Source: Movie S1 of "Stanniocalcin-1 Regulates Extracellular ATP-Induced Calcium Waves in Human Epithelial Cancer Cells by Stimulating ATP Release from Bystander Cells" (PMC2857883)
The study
The authors mechanically injure confluent monolayers of human epithelial cancer cell lines, film intracellular calcium live, and test whether the secreted protein STC1 and extracellular ATP play a part in the response.

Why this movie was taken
It appears to be the untreated control, to be compared with a matching movie of cells pretreated with STC1; the caption names no treatment. A confluent monolayer of A549 lung cancer epithelial cells is loaded with the calcium dye Fluo-4 (green, brighter when calcium rises). A linear scratch is made by hand with a bent pipette tip during filming; the first frame is before the scratch. Single panel, widefield fluorescence, 37°C. Images were collected at 2 frames per second, with playback stated as 10 times original speed. No clock or scale bar is seen in the supplied frames. The caption gives magnification as 40×, while the methods state a 4× objective, so the scale is unsure.

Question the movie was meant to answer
Does calcium change in the cells of the monolayer after a mechanical scratch, and if so, where, when and how far from the scratch?

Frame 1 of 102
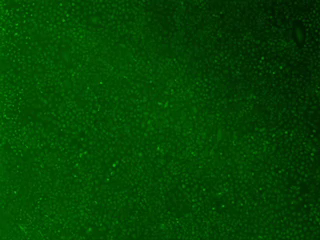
A549 cells, a lung cancer line with features of the alveolar lining, form a closed epithelial sheet here, and at rest they keep cytosolic calcium near 100 nM, roughly ten-thousandfold below the medium, by pumping it out across the plasma membrane and into the endoplasmic reticulum. That steep gradient lets calcium act as a fast alarm: it can enter through torn membrane or mechanically gated channels, or leave the ER when IP3 opens its receptors. In other epithelia, injured cells spill ATP, which binds P2Y receptors on intact neighbours and drives IP3 production, while gap junctions can pass signals directly from cell to cell. The scratch will test whether cells that were never touched respond, and how far away; a diffusing messenger should produce a delayed response that weakens with distance.

For now the sheet is intact and quiet. Thousands of cells show dim, fairly even Fluo-4 signal, with no wound and no patch of coordinated calcium elevation. The few scattered brighter cells may have higher calcium, but could equally be rounded, damaged or more heavily dye-loaded; one frame cannot separate these. The broad fall in brightness toward one side probably reflects uneven illumination or background rather than a calcium gradient, so each region must be judged against its own baseline.

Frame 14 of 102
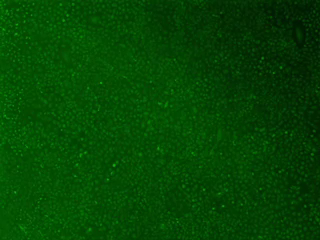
The A549 sheet stays at rest: over roughly 6.5 seconds (if each movie frame is one acquired image), no cell group raises its Fluo-4 signal, no wave crosses the layer, and no wound has opened. Calcium entry and leak are therefore probably still balanced by the pumps, with too little ATP or other agonist around the cells to set off a coordinated release.

The scattered brighter cells hold their positions and nearly constant brightness. That argues against brief calcium spikes, which in many epithelial cells rise within a second or two and decay over several to tens of seconds. Heavier dye loading, rounding or lasting damage with sustained high calcium fits better, though slow oscillations could be missed in so short a window. This steady stretch gives each region its own baseline, and shows that imaging alone has not triggered a visible response so far.

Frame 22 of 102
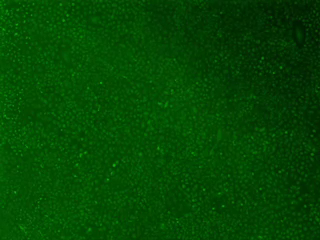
The A549 sheet is still at rest: about 4 seconds on (roughly 10.5 seconds in all, if each movie frame is one acquired image), no wound has opened and no group of cells has raised its Fluo-4 signal above its own baseline. The dim half of the layer looks very slightly lighter, but the shift is smooth and spans many cells and the gaps between them. A change in background light, perhaps from the pipette or medium moving above the cells, therefore explains it better than calcium release, which should brighten individual cells against their neighbours.

The scattered bright cells remain steady, and their neighbours stay dim. Whatever keeps these cells bright, they are not setting off visible responses around them, so if any are damaged, they are probably not releasing enough ATP to activate adjacent cells.

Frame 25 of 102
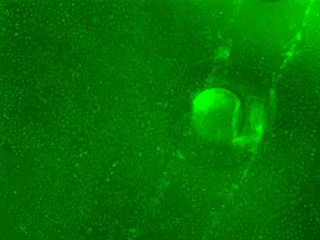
The A549 sheet is being injured: the pipette tip now presses into the layer, and cells along two broken, roughly parallel tracks flanking its path are suddenly bright in Fluo-4. No such tracks were visible half a second earlier (if each movie frame is one acquired image), so the damage is abrupt. Torn membrane would let millimolar calcium pour into the cytosol down its steep gradient, and stretch-gated channels may add to this in cells that were only deformed. Folded or piled-up sheet would also look bright, so the tracks cannot yet be read as calcium alone. Some spots seen earlier seem to persist between them, leaving the extent of cell removal uncertain.

The tip's large glow and the smooth background rise are probably light from the pipette, supporting the earlier reading. Away from the tracks, individual cells do not yet stand out above their neighbours: no spreading wave is visible, as expected if any released ATP has had little time to diffuse.

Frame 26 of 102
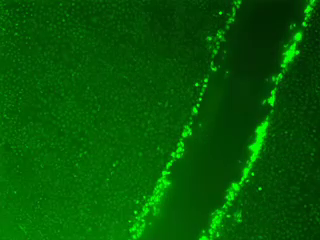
The A549 sheet now has an open wound: the tip has left the field and the strip between the two tracks is almost bare, so nearly all of its cells were torn away, settling the earlier doubt about removal. The cells lining both margins show very strong Fluo-4 signal, in a band from one to several cells wide. Many stand out as single bright cells, which fits calcium flooding through torn or stretched membrane, but in the thick, merged clumps, piled-up cells probably add brightness.

Behind this rim, the intact cells stand out no more from their neighbours than before, apart from a few bright ones close to the edge. The whole sheet is lighter than before the scratch, but smoothly and mostly toward one end of the wound, where the bare gap looks lighter too. Stray light from the departing pipette therefore explains it better than calcium. About half a second after the previous frame, ATP would have diffused only about one or two cell widths, so a narrow rim is expected whether or not a messenger is spreading. The margin cells are the likely ATP source; a delayed rise in untouched rows would be the telling sign.

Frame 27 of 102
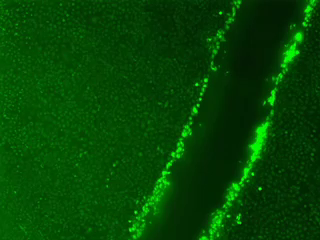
The A549 cells at the wound margins keep their calcium high, and the first cells just behind them are starting to rise. About one second after the tracks appeared (if each movie frame is one acquired image), many cells in the first one or two rows have brightened since the previous frame, more of them on the more damaged side. Deeper rows are almost unchanged. Cells this close to the edge may have been stretched or torn as well, so their rise could still be calcium entry rather than a response to a messenger. In the rim itself, entry through damaged membrane is probably still outpacing the pumps, or those cells have lost their barrier altogether.

The dimming of the sheet is not a fall in calcium, because the cell-free gap darkens with it as the last pipette light goes.

A soft haze along part of one margin now stands out in the gap. It may be out-of-focus light from piled-up cells, or Fluo-4 leaking from torn ones, which would fluoresce strongly in millimolar calcium. If cells are leaking dye, ATP should escape too.

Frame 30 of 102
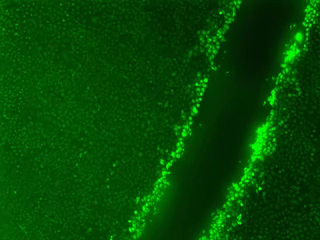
The calcium response is now spreading from the injured rim into A549 cells the tip probably never touched. Over about 1.5 seconds, cells behind both margins brighten where they sit: a few first, then more, adding up to several rows in places. They were dim just after the scratch and have not moved, so this is a real delayed calcium rise rather than folded sheet, and membrane torn at the moment of injury does not easily explain it.

The delay and outward order fit a messenger. ATP spilled by damaged cells could diffuse to P2Y receptors and, through phospholipase C and IP3, open the ER stores; those steps alone commonly take a second or so. IP3 or calcium passing through gap junctions would give a similar pattern, so the movie cannot yet choose.

The front is patchy, reaching deep beside one thick clump but also along a thinner stretch of the opposite margin, so ATP release or cell sensitivity probably varies locally. Distant cells remain near baseline.

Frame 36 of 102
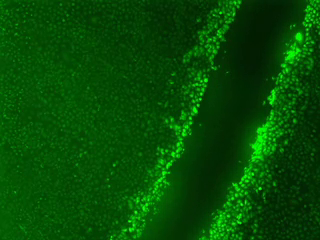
The calcium wave keeps travelling outward, and A549 cells on both sides of the wound are recruited row after row. Over about 3 seconds the patchy responses behind each margin fill into an almost continuous band, roughly four to six rows deep on one side and deeper in places on the other. The newest responders are generally dimmer than the rim, as expected if the messenger weakens with distance, although some are still on their way up.

Several rows within about 5.5 seconds of injury is within reach of diffusing ATP, given cells of typical size. A few cells brighten ahead of the front with dim cells between them, which favours an extracellular signal acting on cells of unequal sensitivity, but does not exclude gap junctions.

Cells recruited earlier remain bright, so calcium release or entry is still keeping up with the pumps. The difference between sides may reflect more ATP spilled along the more heavily damaged margin. Distant cells show no clear rise.

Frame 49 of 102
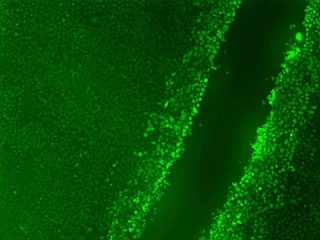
The calcium wave is still moving outward about 12 seconds after injury, while the first A549 cells to respond behind the rim are starting to recover on both sides. Over about 6.5 seconds the depth at which half the cells respond grows by about half, to roughly six rows on the less damaged side and eight on the other. New responders are mostly dimmer and scattered, with some bright cells beyond dim neighbours. That fits ATP becoming dilute, so that only more sensitive cells cross the threshold for IP3-driven release. Gap junctions are still not excluded.

Several early rows lose roughly a quarter of their peak signal along both margins, while edge cells fall much less. Distant cells hold their brightness, so bleaching does not explain this. The intact cells are probably closing their IP3 receptors and pumping calcium back into the ER and out of the cell, whereas torn edge cells may still be leaking it in.

A handful of cells near the margins have already dipped and risen again, about 7 seconds after their first peak. Such repeats suggest that IP3 receptors close and reopen while the messenger is still present, rather than one discharge that simply drains away. Far from the wound, the sheet shows no clear rise.

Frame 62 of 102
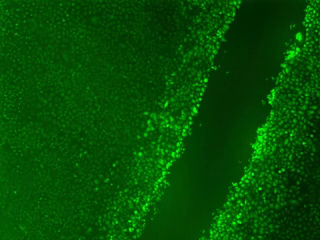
The calcium wave is still recruiting A549 cells about 18.5 seconds after injury, but more slowly. Over 6.5 seconds the responding zone gains one or two scattered, mostly dim rows on the less damaged side, and on the other side cells farther out, toward the previously quiet area, rise above their baseline. On both sides the depth reached since 2.5 seconds after injury has grown roughly as the square root of time. That slowing is what a diffusing messenger such as ATP would give, perhaps also broken down by ectonucleotidases; a wave regenerated by each cell would be expected to hold its speed better. Gap junctions remain possible.

Behind the front, recovery is uneven on both sides: about a quarter of earlier responders dim clearly, most hold, and at least fifteen pulse a second or third time. In wounded corneal endothelium, similar pulses depend on IP3 signalling (PMC6409003), so repeated ER release is a likely explanation here.

The haze beside the thick clumps has stopped growing, while the middle of the gap keeps brightening, so the glow is evening out. That favours leaked Fluo-4 dispersing over out-of-focus light alone, and makes ATP escape more plausible. The distant sheet stays near baseline.

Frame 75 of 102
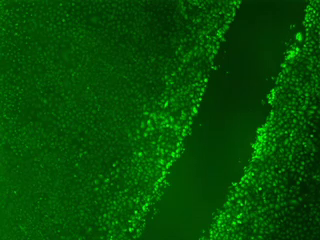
The calcium wave keeps creeping outward about 25 seconds after injury, at a falling rate. Over these 6.5 seconds roughly forty more A549 cells respond, against about seventy in the interval before, most of them dim and scattered along the outer fringe of the less damaged side. On the more damaged side, cells toward the dark corner go on rising. The continued square-root-like slowing fits one early burst of ATP spreading ever more thinly, and argues further against a wave that each cell fully regenerates. Breakdown of ATP and gap-junction signalling remain untested here.

Behind the front most cells now hold a raised plateau, and about a fifth dim further, without moving. Clearance or continuing calcium entry therefore differs between neighbours. About a dozen cells scattered over both sides pulse again, each on its own timing; one cell about six rows from the edge has now peaked four times, about every 6 seconds. Neighbours do not pulse in step, so each cell probably sets its own rhythm under a lasting stimulus.

The gap goes on brightening while the cells beside it do not, as expected for leaked dye dispersing rather than glare. The distant sheet remains near baseline.

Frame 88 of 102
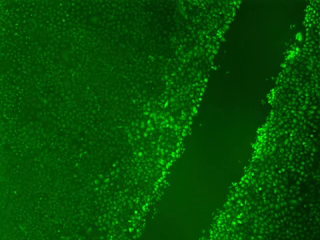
The calcium wave is still advancing slowly about 31.5 seconds after injury, and most A549 cells behind it hold their signal. Over these 6.5 seconds about thirty-five more cells respond, only slightly fewer than in the interval before. On the less damaged side they are scattered single cells and small groups at the outer fringe, among neighbours that stay dim. This suggests that the messenger still reaches them but is now near threshold, so each cell's sensitivity, perhaps its P2Y receptor number or how readily its IP3 receptors open, decides whether it fires. On the other side, the response has run out of the field along the upper stretch, but in the dark corner dim cells are still being recruited.

Behind the front the typical cell shows almost no net change and stays well above baseline, while about a dozen cells continue to pulse. After the early release from the ER, lingering ATP or store-operated calcium entry could sustain this plateau, but the movie cannot distinguish them; repeated pulses do suggest that some stimulus persists. The margin cells do not visibly move into the gap, as expected, since migration takes hours.

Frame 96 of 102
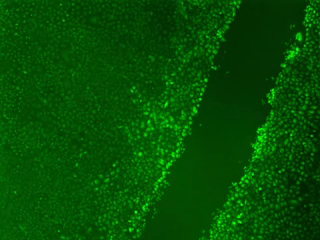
The calcium response is still adding A549 cells at its outer fringe about 35.5 seconds after injury, some twenty over these 4 seconds. The clearest are three formerly dim cells, roughly eleven rows from the margin on the less damaged side. They begin to rise one after another, about a second apart, and each climbs over several seconds; the last is still rising. Two cells just nearer the wound had begun to brighten a little before them, while most others around, including some closer in, do not respond. A rise this late fits IP3-driven release that starts once a cell crosses its threshold, with the delay set by slow arrival of dilute ATP or slow build-up of IP3.

Because the cells fire in sequence and lie side by side, one may have recruited the next through gap junctions or a little locally released ATP. A thinning front crossing cells of shared but slightly unequal sensitivity would look the same, so local relay remains possible even though the main front slowed like a diffusing signal.

Elsewhere, cells behind the front and along the margins hold their signal with little further dimming. Release or entry is therefore nearly matching clearance, and the pumps have not restored rest.

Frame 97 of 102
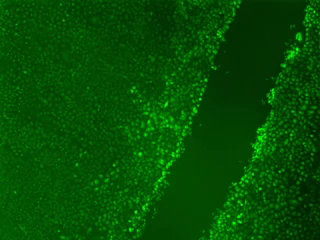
The A549 sheet shows little calcium change over this half second, about 36 seconds after injury. In the late-firing cluster at the outer fringe of the less damaged side, the two earlier cells stay bright and the last one is still climbing slightly; most neighbours stay dim, and no new cell clearly joins. The cells behind both margins and the rim keep their pattern, so release or entry is still nearly balancing clearance.

Fine contrast softens very slightly across the distant sheet and by about a tenth in the responding cells, all in one step. This is probably an image-compression effect rather than recovery, since pumps would not clear so many cells at once in half a second. The interval is too short to show whether the cluster passes its signal on, so local relay and shared sensitivity both remain possible.

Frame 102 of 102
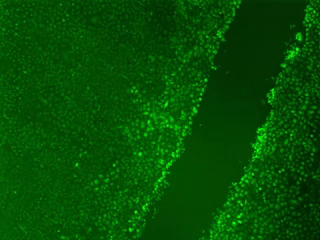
The A549 sheet ends the movie with calcium still raised around the wound, about 38.5 seconds after injury, and with the response not quite finished. In the late-firing cluster, the two cells that rose first are past their peak and falling slowly, while the last one rises further and then levels off. All remain far above baseline, so neither the length of their pulse nor how it is cleared can be judged. Most cells nearer the wound hold their signal. The cluster's other neighbours rise little or not at all, so no further relay is seen there. Elsewhere along both fringes a few more cells brighten weakly, so recruitment is sparse but continuing.

Overall, calcium rose at once in the injured rim, then with growing delay and weakening strength across many untouched rows, while the far sheet stayed near baseline. Some responders pulsed repeatedly rather than simply rising and falling. The front slowed roughly as the square root of time, which favours a diffusing signal such as ATP. In scratched breast cancer cells, breaking down ATP or blocking P2Y2 receptors stopped the spread (PMC5982755). Without such blockers, this movie cannot prove the same for A549, nor show what STC1 does.

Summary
A549 cells hold cytosolic calcium low by pumping it out and into the ER, so injury can use calcium as a fast alarm. The intact sheet was quiet for about 12 seconds (times assume each movie frame is one acquired image). The scratch then tore away a strip of cells, and the surviving margin cells brightened in Fluo-4 within half a second, probably by calcium entry through damaged membrane. The first cells just behind the margins began to rise by about 1 second; by 2.5 seconds apparently untouched cells were responding, and by 5.5 seconds several rows on both sides. The front kept moving outward, its depth growing roughly as the square root of time, and still recruited a few cells at the end, 38.5 seconds after injury. Early responders on both sides began recovering by 12 seconds, yet most responders ended well above baseline, and at least 35 of about 630 pulsed repeatedly. The pattern fits a diffusing messenger such as ATP driving IP3-dependent ER release, with pumps slowly clearing calcium; the movie tests none of these steps.

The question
Yes: Fluo-4 shows calcium rising after the scratch, first in margin cells (frames 25 and 26), then in cells behind both margins (from frame 27, clearly by frame 30), with recruitment falling but not ending by frame 102. The movie answers whether, where and when clearly, with the pre-scratch frames as each cell's baseline. It answers how far only partly. On the less damaged side, half the cells respond out to roughly ten rows, with stragglers a few rows beyond, and distant cells stay near baseline; the front had not stopped. On the other side it goes deeper, leaving the field along one stretch and still filling the dark corner. The uncertain magnification prevents a reliable distance in micrometres. The movie does not identify the messenger or show any effect of STC1.

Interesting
First, responsiveness is patchy: on the less damaged side, one patch well behind the margin ends brighter than many cells nearer the wound. The pattern is clear; the cause is not. Some of its cells were slightly brighter before injury, so dye loading could contribute, as could P2Y receptor number. Ratiometric imaging with uniform ATP perfusion would separate these.

Second, a small distal cluster fired late, about 32 to 36 seconds after injury, its three cells starting about a second apart past unresponsive cells. It may reflect local relay or a thinning front crossing sensitive cells; I am confident of the event, unsure of the mechanism. Apyrase and, separately, gap-junction blockers would help, with repeats to show that it recurs.

Third, some responders pulse every 6 to 12 seconds, one of them six times, while most settle on a raised plateau. No cell pulsed before the scratch and none did so in the distant sheet. Lingering ATP with IP3 receptors cycling open and shut would explain the pulses, as proposed in wounded corneal endothelium (PMC6409003); lingering ATP, store-operated entry or slow pumping could each hold the plateau. Washing in apyrase after the peak, removing external calcium or blocking Orai channels would distinguish them, with longer filming.

